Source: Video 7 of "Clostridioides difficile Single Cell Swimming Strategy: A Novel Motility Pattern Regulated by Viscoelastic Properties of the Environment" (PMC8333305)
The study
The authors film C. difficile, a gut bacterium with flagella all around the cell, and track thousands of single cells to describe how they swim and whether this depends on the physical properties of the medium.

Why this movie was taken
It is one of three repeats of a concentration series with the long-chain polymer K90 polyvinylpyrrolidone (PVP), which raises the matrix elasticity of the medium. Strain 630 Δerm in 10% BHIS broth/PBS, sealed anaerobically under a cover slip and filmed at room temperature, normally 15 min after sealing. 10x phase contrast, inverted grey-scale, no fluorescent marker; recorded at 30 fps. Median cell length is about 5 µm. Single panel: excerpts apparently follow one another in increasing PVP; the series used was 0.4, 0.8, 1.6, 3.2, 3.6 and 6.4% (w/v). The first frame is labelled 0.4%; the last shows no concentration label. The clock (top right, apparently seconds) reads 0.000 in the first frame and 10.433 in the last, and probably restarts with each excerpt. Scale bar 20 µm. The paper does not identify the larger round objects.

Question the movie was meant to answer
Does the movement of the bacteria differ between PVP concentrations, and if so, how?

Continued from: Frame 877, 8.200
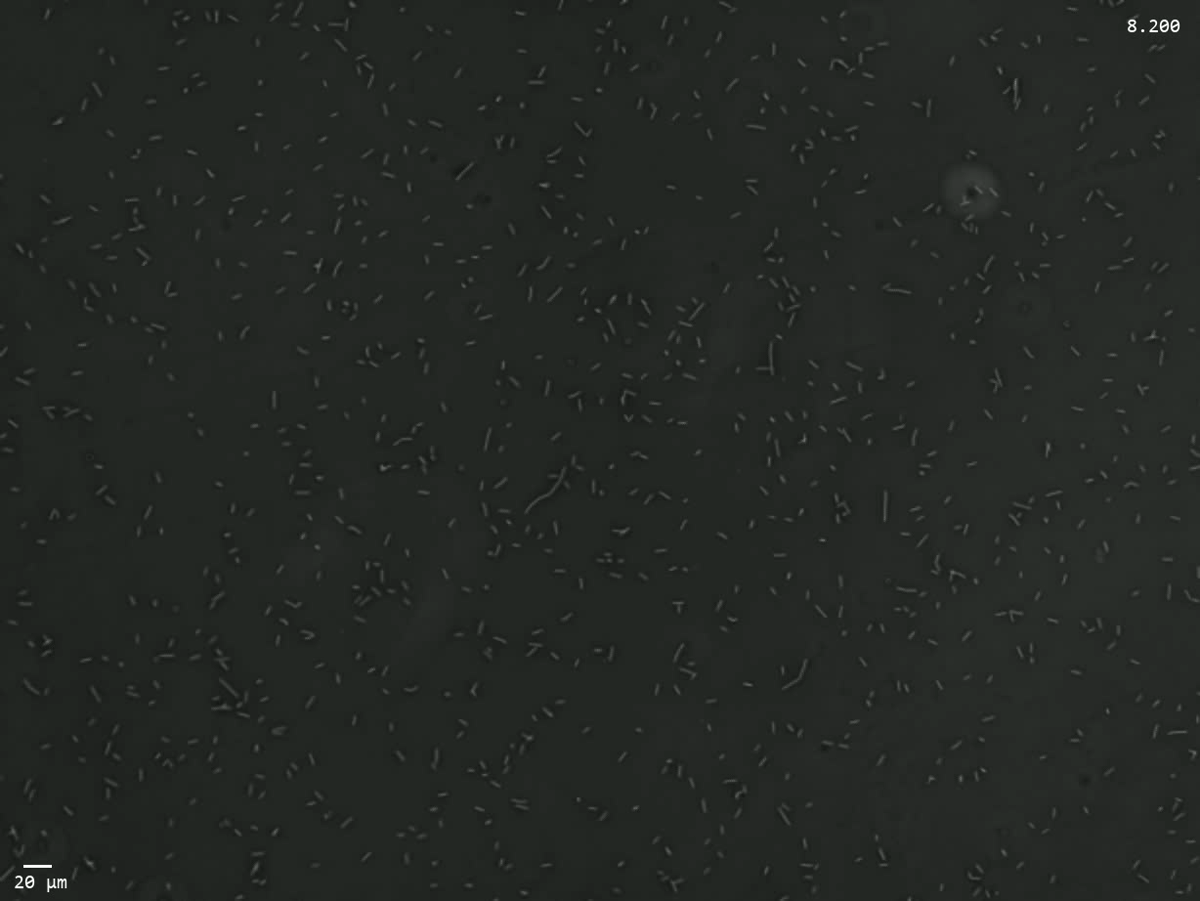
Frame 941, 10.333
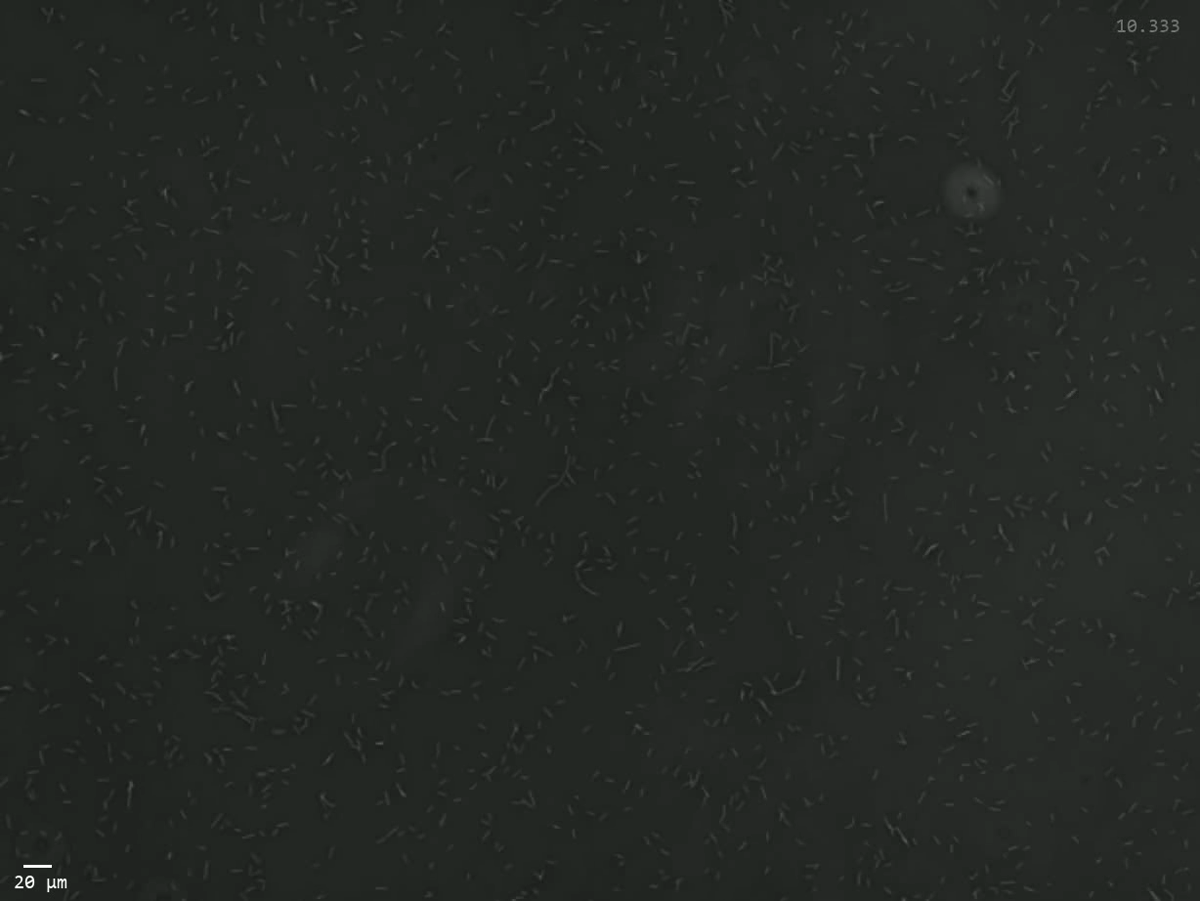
At 1.6% PVP, *C. difficile* rods keep shuttling over several micrometres, in no shared direction, until at least 9.9 s. Nearly a third make net progress of more than 4 µm within a second, the same share as at the start, so the pattern is stable. In a medium several times thicker than water, Brownian motion should carry a 5 µm rod well under a micrometre in 2 s, so flagellar thrust drives these moves.

The knot beside the straight rod stays compact until about 8.9 s, then appears to loosen into a short, ragged row. That weakens lasting adhesion as its cause and fits a temporary meeting of moving cells. The straight rod hardly moves. The wavy filament turns little but slides on along its length and then back by about 7 µm, another reversal without turning round.

By 10.333 these cells are fading into a fourth population, probably 3.2%, with unfamiliar curved and hooked long cells. The overlap creates the crowding and says nothing yet about that dose.

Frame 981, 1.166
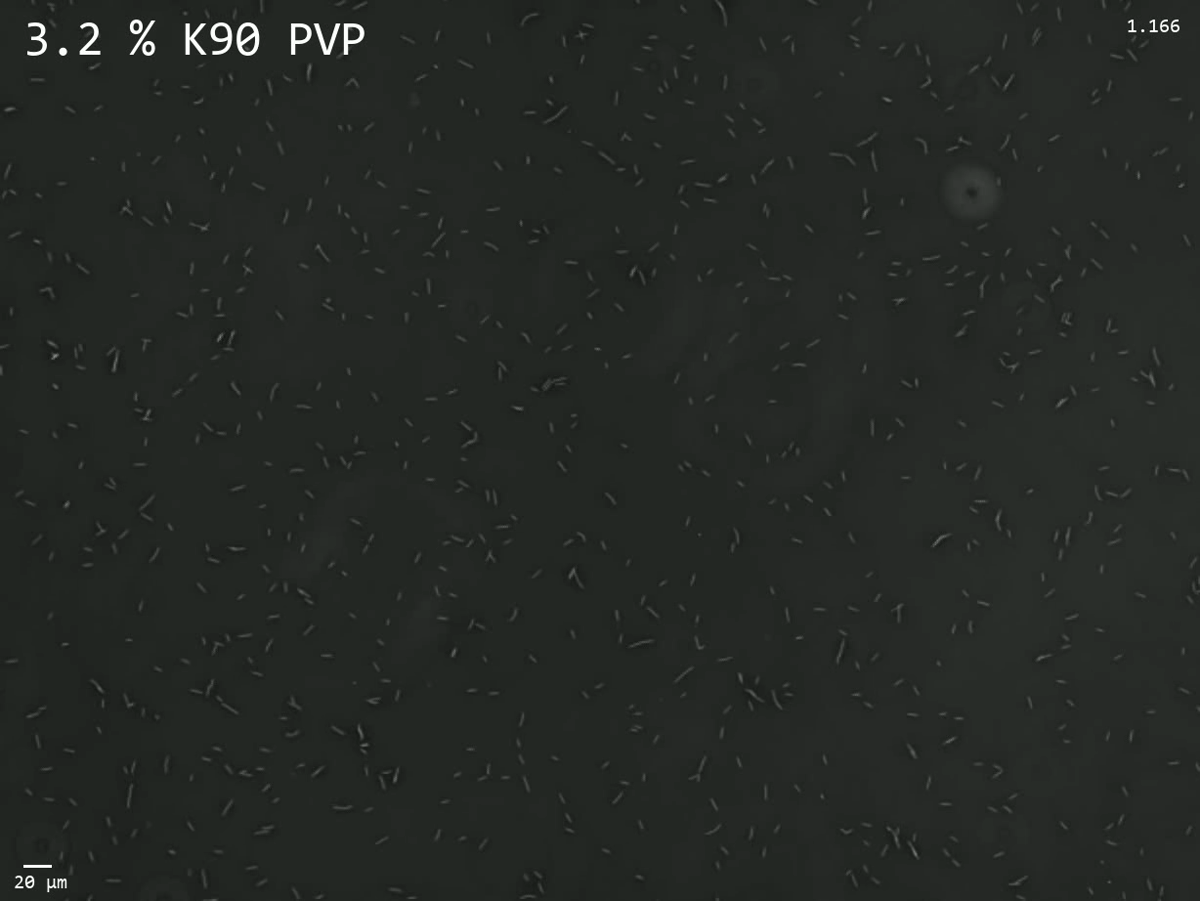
A fourth *C. difficile* population, in 3.2% PVP, is swimming from the start. About four cells in five already advance along their own axis at 9 to 10 µm/s, including the short rods: from 0.100 to 1.166 s, one small fan of rods and one close pair shift by roughly 10 µm in different directions. The remaining rods hardly move. Headings cover all directions and the still cells do not drift, so this is not flow.

At this dose the chains probably overlap heavily, and the medium is likely at least ten times more viscous than water. A 5 µm rod should then diffuse only a few tenths of a micrometre in a second, so flagellar thrust explains these steps. At 1.6% a cell would typically have reversed after little more than a second; most cells here have not done so yet. Their pace is slightly higher than along a 1.6% leg, although thicker medium should add drag. Entangled chains may steady the body or help the bundle grip, but neither is visible.

Several curved and hooked long cells are in this population, so straightness of the body is not required for membership of a motile sample.

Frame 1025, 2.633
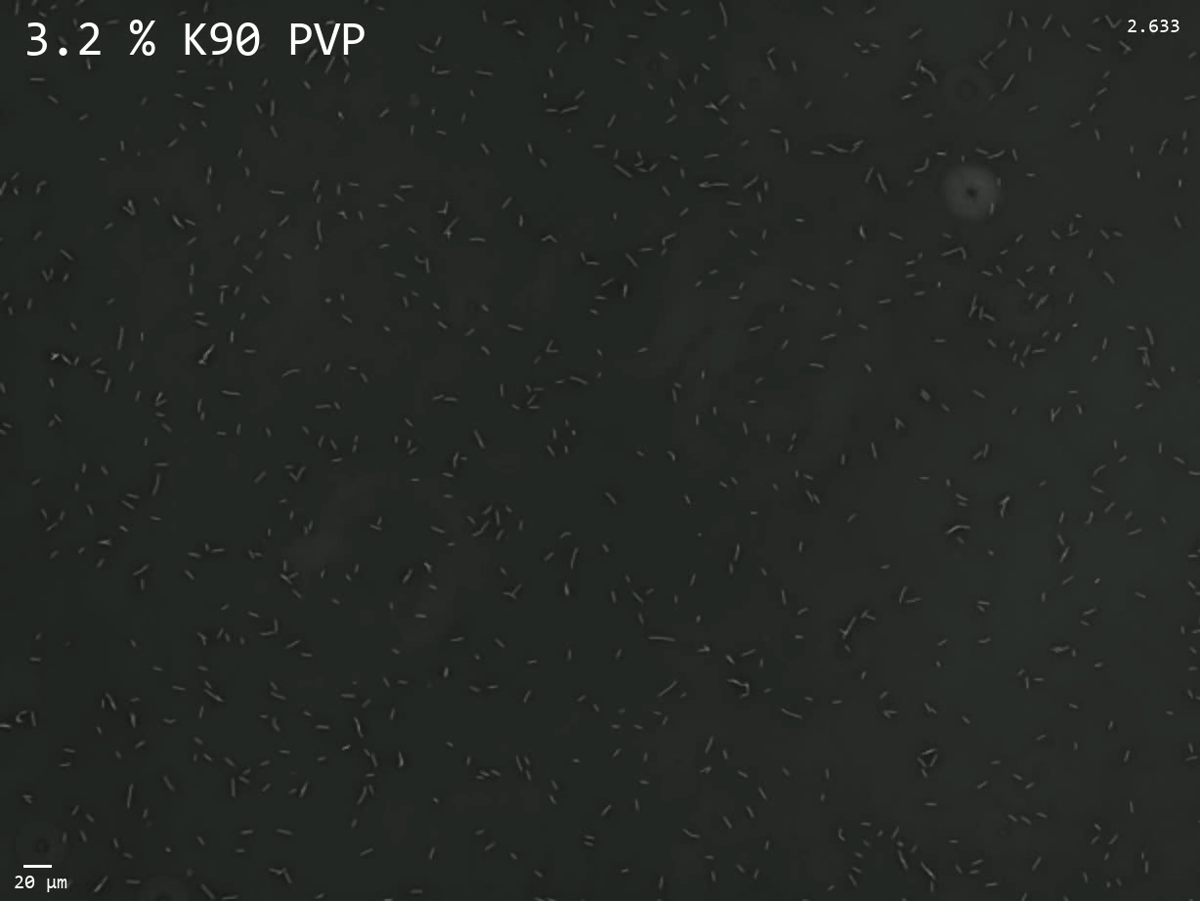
At 3.2% PVP, most *C. difficile* cells swim steadily for more than a second, along the line in which their bodies point. A longer rod slides about 14 µm away from its neighbour in 1.5 s, lengthwise and with little turning. A close pair advances roughly 17 µm, also nearly lengthwise, over successive steps. These are typical: about four-fifths of the cells keep running, at 9 to 10 µm/s. Diffusion in so viscous a medium should give well under a micrometre and would not follow the body axis, so working flagellar bundles are the likely drive.

Other rods hardly move, and one bright cluster stays within a few micrometres while its members shift, so flow is not responsible and not every cell swims.

Cells at 0.8% and 1.6% also moved along their axis at 7 to 8 µm/s, but kept undoing their progress. The main difference here is that runs continue in one direction. Entangled chains may suppress wobble, improve thrust or hold the bundle together, but that is a guess.

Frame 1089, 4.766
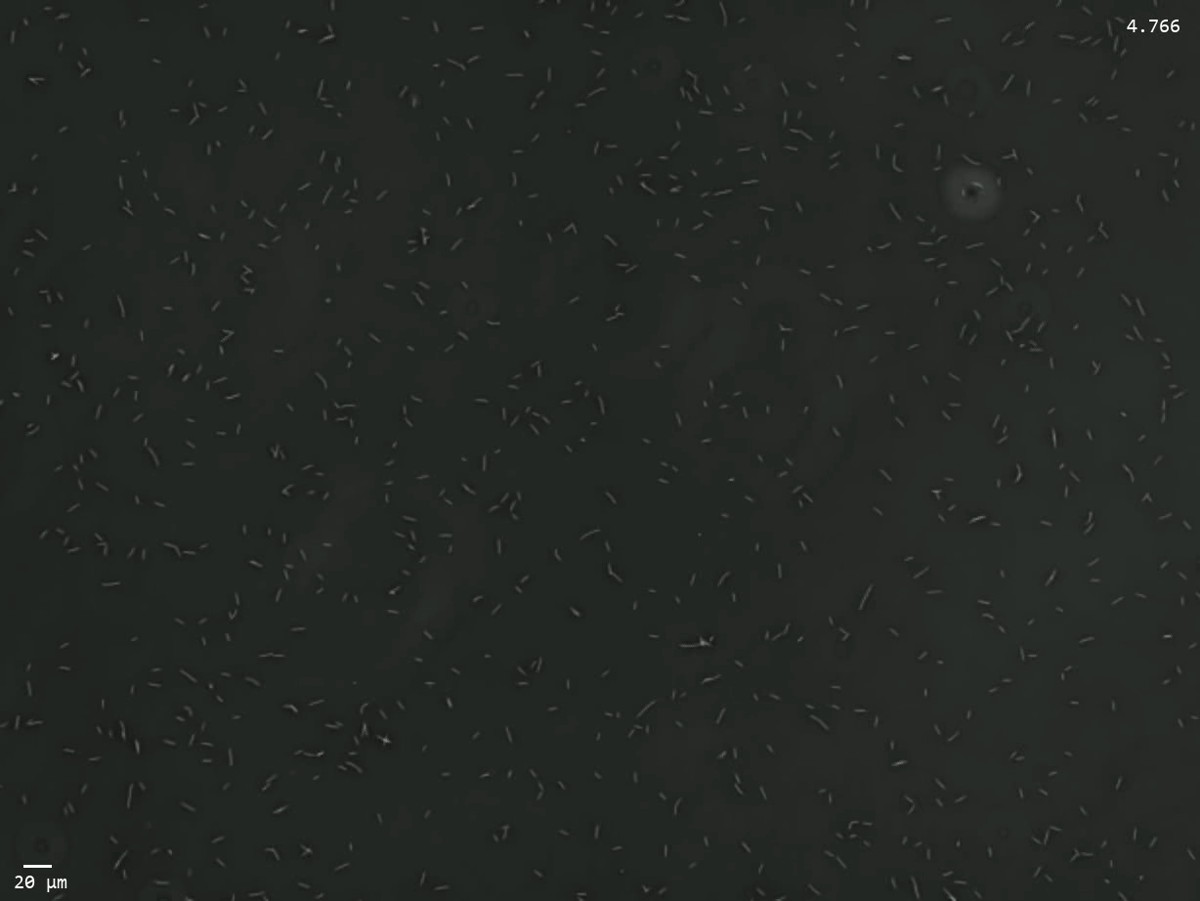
At 3.2% PVP, *C. difficile* cells keep swimming for another two seconds, enough to remake most local neighbourhoods. At 0.4%, many groupings outlasted six seconds. Stretches of rods exchange neighbours while scattered rods and a compact body hold their places, so self-propulsion explains the turnover better than flow.

Meeting cells are not bound together. Several rods crossing in a bright wedge stay close until about 3.3 s, then separate into a loose row by 3.7 s, while a nearby fan changes shape but shifts only about 10 µm. Such brief contacts weaken polymer-driven clumping as the reason for local groups.

Running cells rarely turn back. Runners average well under one reversal in half a minute, against one or more per second in the shuttling cells at 0.8% and about one every two seconds at 1.6%. Many paths bend, and a few close into circles, with left and right turns equally common. Turning thus goes on without interrupting thrust. Longer uninterrupted runs, more than a much higher speed, explain the improved travel; whether viscosity or elasticity suppresses the reversals is not visible.

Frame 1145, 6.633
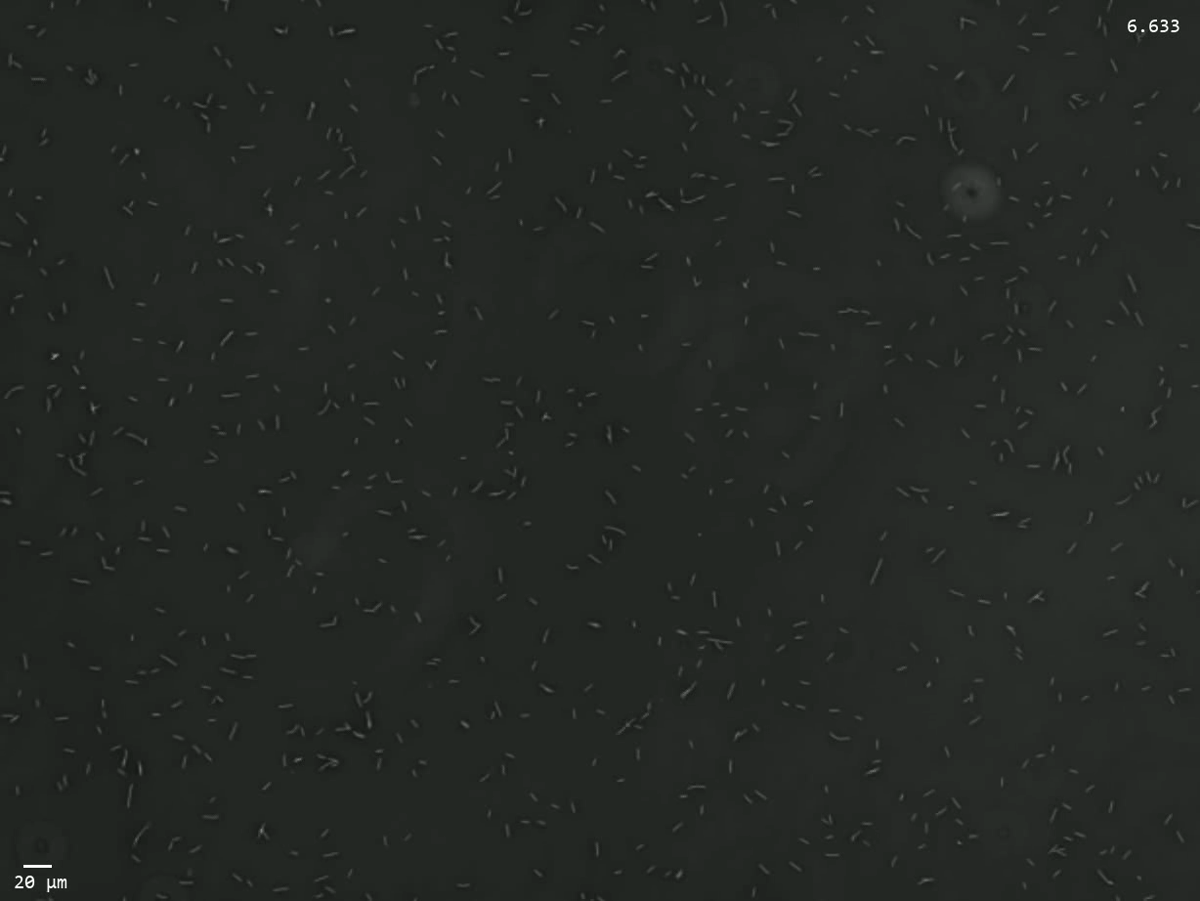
At 3.2% PVP, individual *C. difficile* cells sustain directed runs for nearly 2 s. A rod roughly 15 µm long slides about 22 µm along its own axis in even steps, near 12 µm/s, with little turning. Its motors must be delivering almost continuous net thrust: a lasting reversal or pause would have shown as a shortened or backward step. Another long rod near the middle of the field travels about 19 µm lengthwise, while a third, near the lower left, stays put. Length alone therefore does not decide which cells swim.

The straightness cannot yet be credited to elasticity. A rod this long in so thick a medium should turn only a few degrees by Brownian motion, so viscosity could hold its heading. Sustained travel is more telling, because long cells at 1.6% also drove themselves along their axis but usually came back after about 10 µm. Possibly the entangled chains favour uninterrupted runs, perhaps by stabilising the flagellar bundle, but no filament is visible.

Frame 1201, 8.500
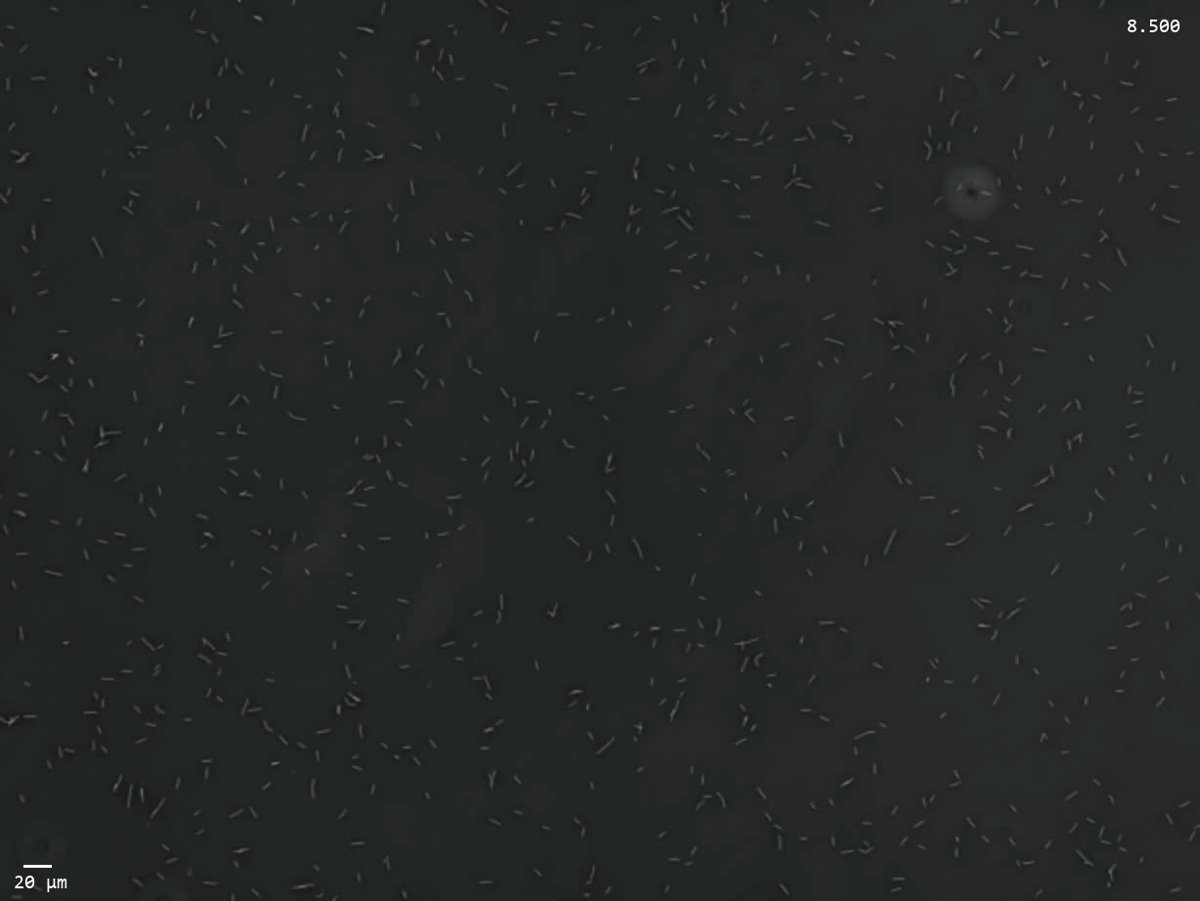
Long *C. difficile* cells at 3.2% PVP hold their pace as well as their heading. Three straight rods, one toward the left edge and two in the right half, each slide about 19 to 23 µm lengthwise in 1.9 s, or 10 to 12 µm/s; the left one can be followed through small, fairly even steps. All three head broadly the same way, but a curved rod near the left edge travels about 19 µm across that direction while a compact body beside it stays put, so flow alone cannot explain the motion.

Across the population, running cells of ordinary length make about 9 µm/s and the longest about 10. This near-independence of length fits flagella spread along the body: a longer cell has more drag but probably more motors too. Artificially elongated *E. coli*, in contrast, swim more slowly than normal ones (PMC5435708).

The curved rod runs into a loose group of short cells and ends up overlapping them, and much of the group rearranges meanwhile. Whether it gets through is not yet visible. Neighbourhoods elsewhere are again largely remade, so swimming shows no sign of fading.

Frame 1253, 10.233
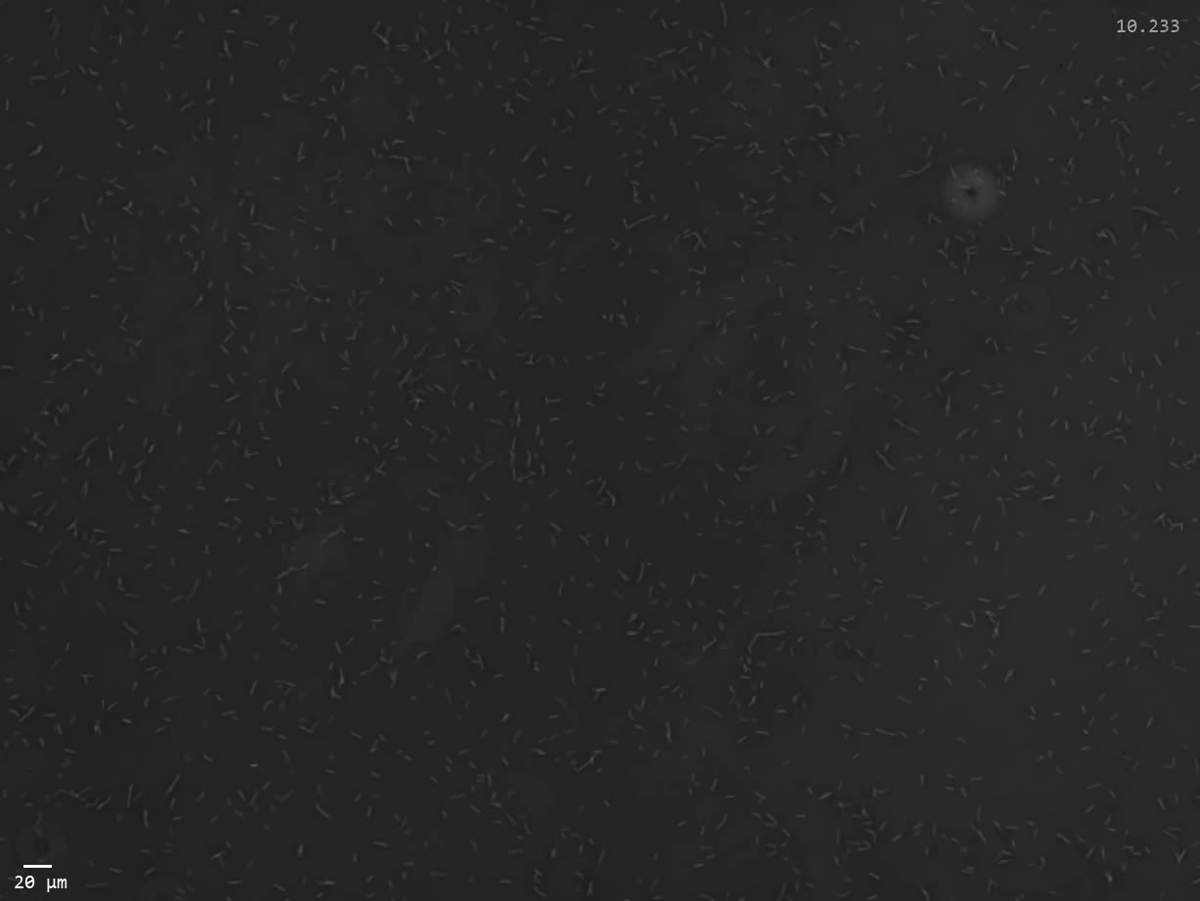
Long *C. difficile* cells at 3.2% PVP keep running in the directions they already held. A straight rod near the left edge, probably the one followed in the last note, slides about 15 µm lengthwise by 9.966 s, in small, fairly even steps near 11 µm/s. Its run can be traced back for about 8 s and 90 µm, so its motors neither pause nor reverse for long. Two straight rods right of centre also advance along their axes. They are not exceptions: among short rods of ordinary length about four in five run as well, only slightly more slowly.

The knot that the curved rod entered stays tight until about 9.3 s, then opens into separate rods, while the compact body nearby holds its place. The curved rod cannot be picked out afterwards, but this contact again looks like a passing jam, not a lasting clump.

By 10.233 these cells are dissolving into a fifth population, probably 3.6%. The crowding is overlap, so that dose cannot be judged yet.

